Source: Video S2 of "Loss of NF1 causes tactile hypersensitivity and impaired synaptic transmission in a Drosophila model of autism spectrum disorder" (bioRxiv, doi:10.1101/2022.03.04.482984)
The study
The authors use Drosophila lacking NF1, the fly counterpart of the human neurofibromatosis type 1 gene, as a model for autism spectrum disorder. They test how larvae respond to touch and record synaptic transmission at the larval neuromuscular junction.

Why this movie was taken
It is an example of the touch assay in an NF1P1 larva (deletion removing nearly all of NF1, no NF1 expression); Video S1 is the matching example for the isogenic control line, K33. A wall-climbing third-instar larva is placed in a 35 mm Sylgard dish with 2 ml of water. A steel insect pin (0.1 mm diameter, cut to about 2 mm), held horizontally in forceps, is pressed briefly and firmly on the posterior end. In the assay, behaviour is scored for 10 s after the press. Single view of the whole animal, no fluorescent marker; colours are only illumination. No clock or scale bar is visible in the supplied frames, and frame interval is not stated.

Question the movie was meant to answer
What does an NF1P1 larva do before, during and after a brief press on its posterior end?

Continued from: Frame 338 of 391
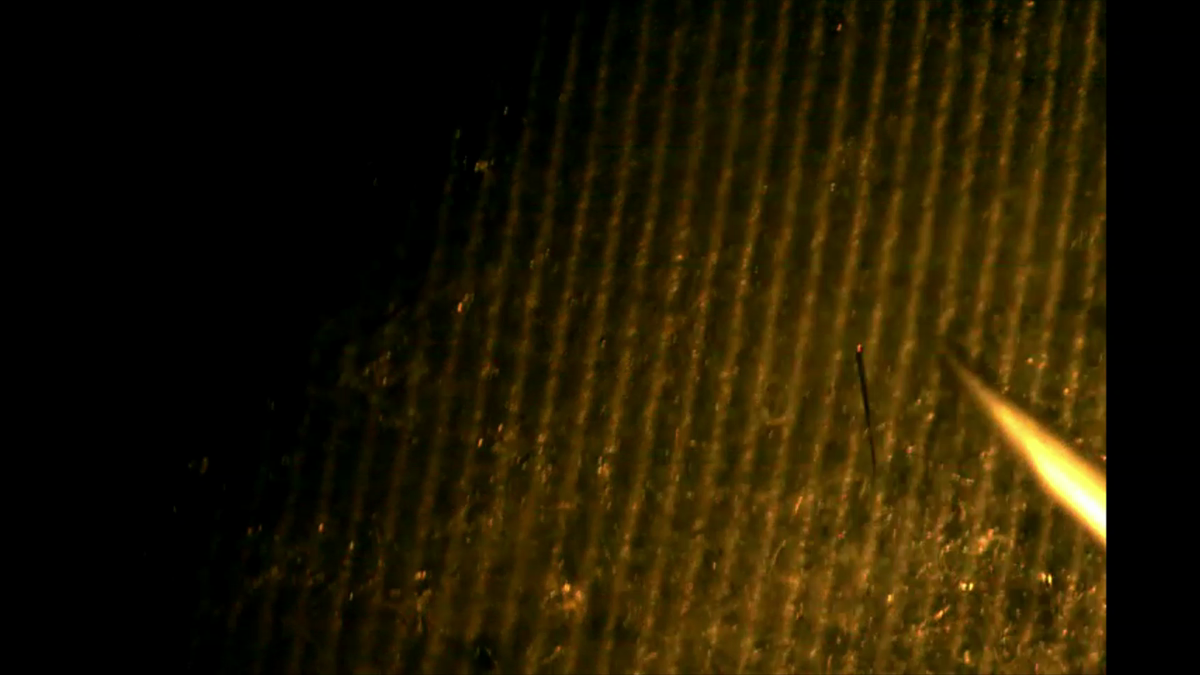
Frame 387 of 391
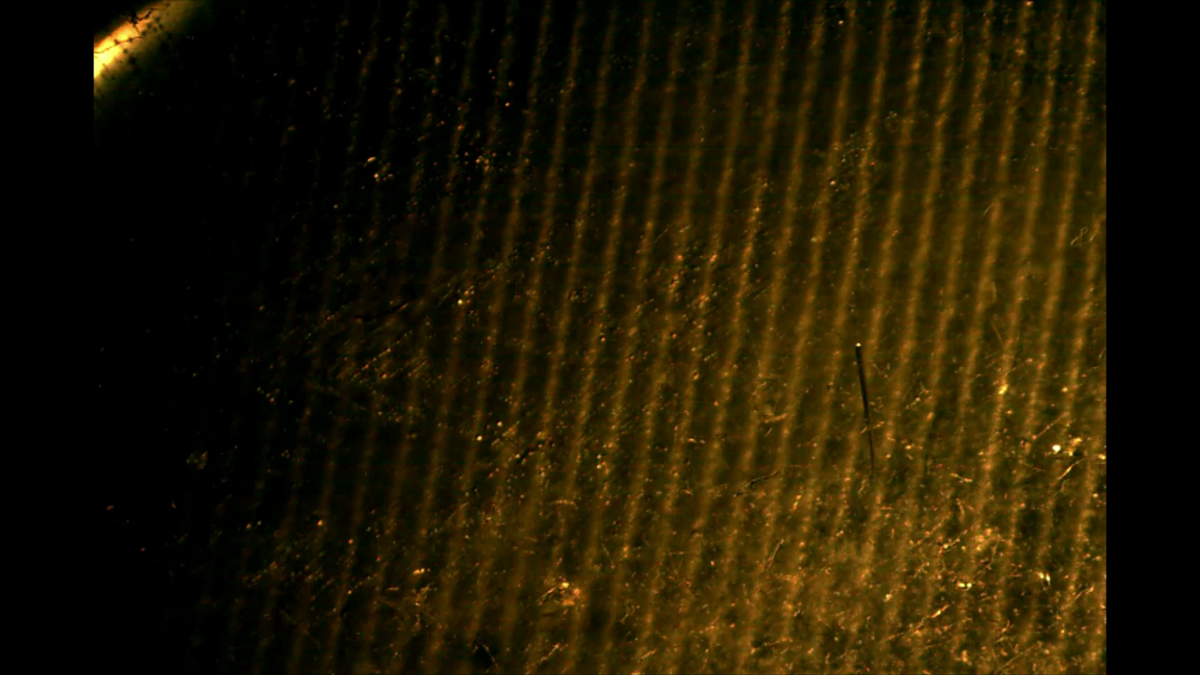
The larva does not return, so the end of its response goes unrecorded: whether its nerve cord stops driving the roll, or resumes forward crawling, cannot be judged. The forceps withdraw early and the darkness over much of the far floor lifts with them, which supports the idea that the hand or tool was blocking the lamp. The newly lit floor shows no body wall or tracheae, making a hidden animal there less likely, though the far margin stays dark. A bright band at that margin stays put once the dish settles and is probably the dish edge or its glare.

The released pin lies still and, after a last small shift, the floor marks hold their places, so handling has ended and no second press was seen. What this movie shows of the NF1-null larva is therefore shortening under the pin, a C-shaped bend, and then two full sideways rolls after release, with the rear opening once in each turn and no escape crawl. In the matching K33 example the larva shortens under the pin but then stays nearly straight, back up and in place. That is the contrast the two movies were chosen to illustrate, but more animals are needed to tie it to NF1.

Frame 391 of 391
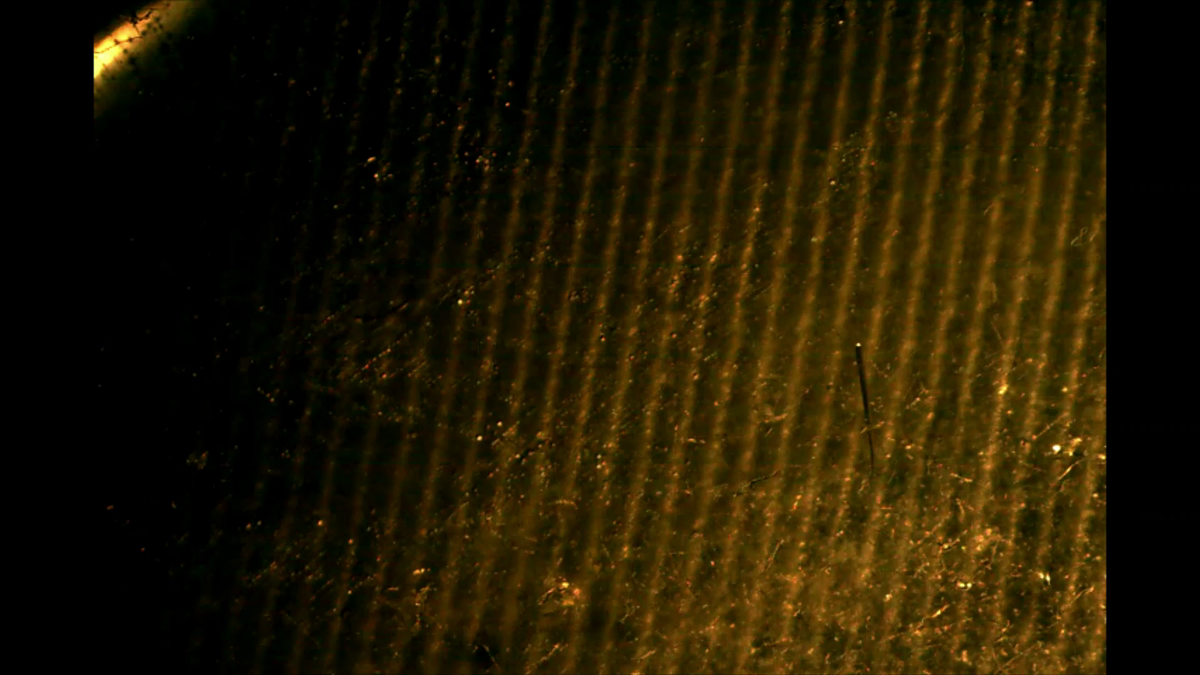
The larva is still absent as the movie ends, so nothing new can be said about whether its muscles have relaxed or its nerve cord has returned to a crawling rhythm. The lit floor shows no body wall, tracheae or spiracles, and the released pin and the floor marks hold their places, so no touch, dish movement or return of the animal is seen in these last frames.

The last direct evidence of its motor state therefore remains the bent body leaving the field just after completing a second roll. That rolling had long outlasted the press, which probably reflects continuing drive from nerve cord circuits to the muscles, but its end point was not recorded. Recovery, further rolling and escape crawling out of view all remain possible, and this single animal cannot show by itself which features depend on losing NF1.

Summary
Touch neurons in the larval body wall signal to the nerve cord, whose motor neurons drive segmental muscles; contraction stronger on one side bends the fluid-filled body, and passing that contraction around the circumference makes it roll. Times are frame numbers because no frame interval is given.

The NF1-null larva lay back upward, nearly straight and mostly still (1-22), then made one small forward advance before any evident press (by 71). Pressed just ahead of its posterior spiracles, it shortened by about a tenth (by 90) and arched abruptly (91). As the pin was withdrawn the C deepened and the back turned by about a quarter toward the convex side (by 109). The belly then came up (by 132) and the back came up again, completing a first 360-degree roll (by 171). A second roll followed in the same direction (171 to about 234). The larva moved sideways throughout, convex side leading, and left view still bent (about 248). It was not seen again, so recovery was not recorded.

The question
The movie answers this for everything but the end. Before the press, the larva rested and advanced slightly (1-71). During it, the larva shortened, then bent (90-91). Afterwards, it held a C and rolled twice, travelling about two body widths per turn (91-234). The spiracles, tracheae and mouthparts, which are fixed to the body, passed around it in the same order both times. This is the rolling escape response; in this group's later use of the assay, a full 360-degree roll is what counted as a response (PMC10198605).

No escape crawl was seen, the end of the response is missing, and without a clock I cannot tell how much of the 10 s scoring period was captured. The matching K33 larva shortened under the pin but stayed nearly straight, back up and in place afterwards. One animal of each line cannot prove an effect of NF1 loss, though larvae without NF1 do respond more often across larger samples (PMC10198605).

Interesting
1. The bend persisted while the body rotated inside it (91-234), so different muscles must have entered the inner curve in turn. In nociceptor-driven rolling, muscle groups are recruited in order around the circumference (PMC13615696). Confidence in the two rolls is high; that the same motor pattern acts here, after a touch the control tolerates, is a guess. Muscle and nociceptor calcium imaging in NF1P1 and K33 larvae, with NF1 restored in selected neurons, would test it.

2. The rear swung outward once per turn, each time as the spiracles came up (162-189 and 222-236), and refolded as the first of these turns went on. This could be separate control of rear segments locked to the roll, or spiracles caught by the water surface, where light rings formed. Confidence in the timing is high, in the cause low. Repeating the press in deeper water would separate them.

3. The larva travelled about 2.2 body widths per turn, whereas a cylinder rolling without slip would cover about 3.1. It may slip, be partly lifted, or be helped or hindered by moving water. Confidence in the distance is moderate, because width is blurred. A side camera and floating particles would tell.

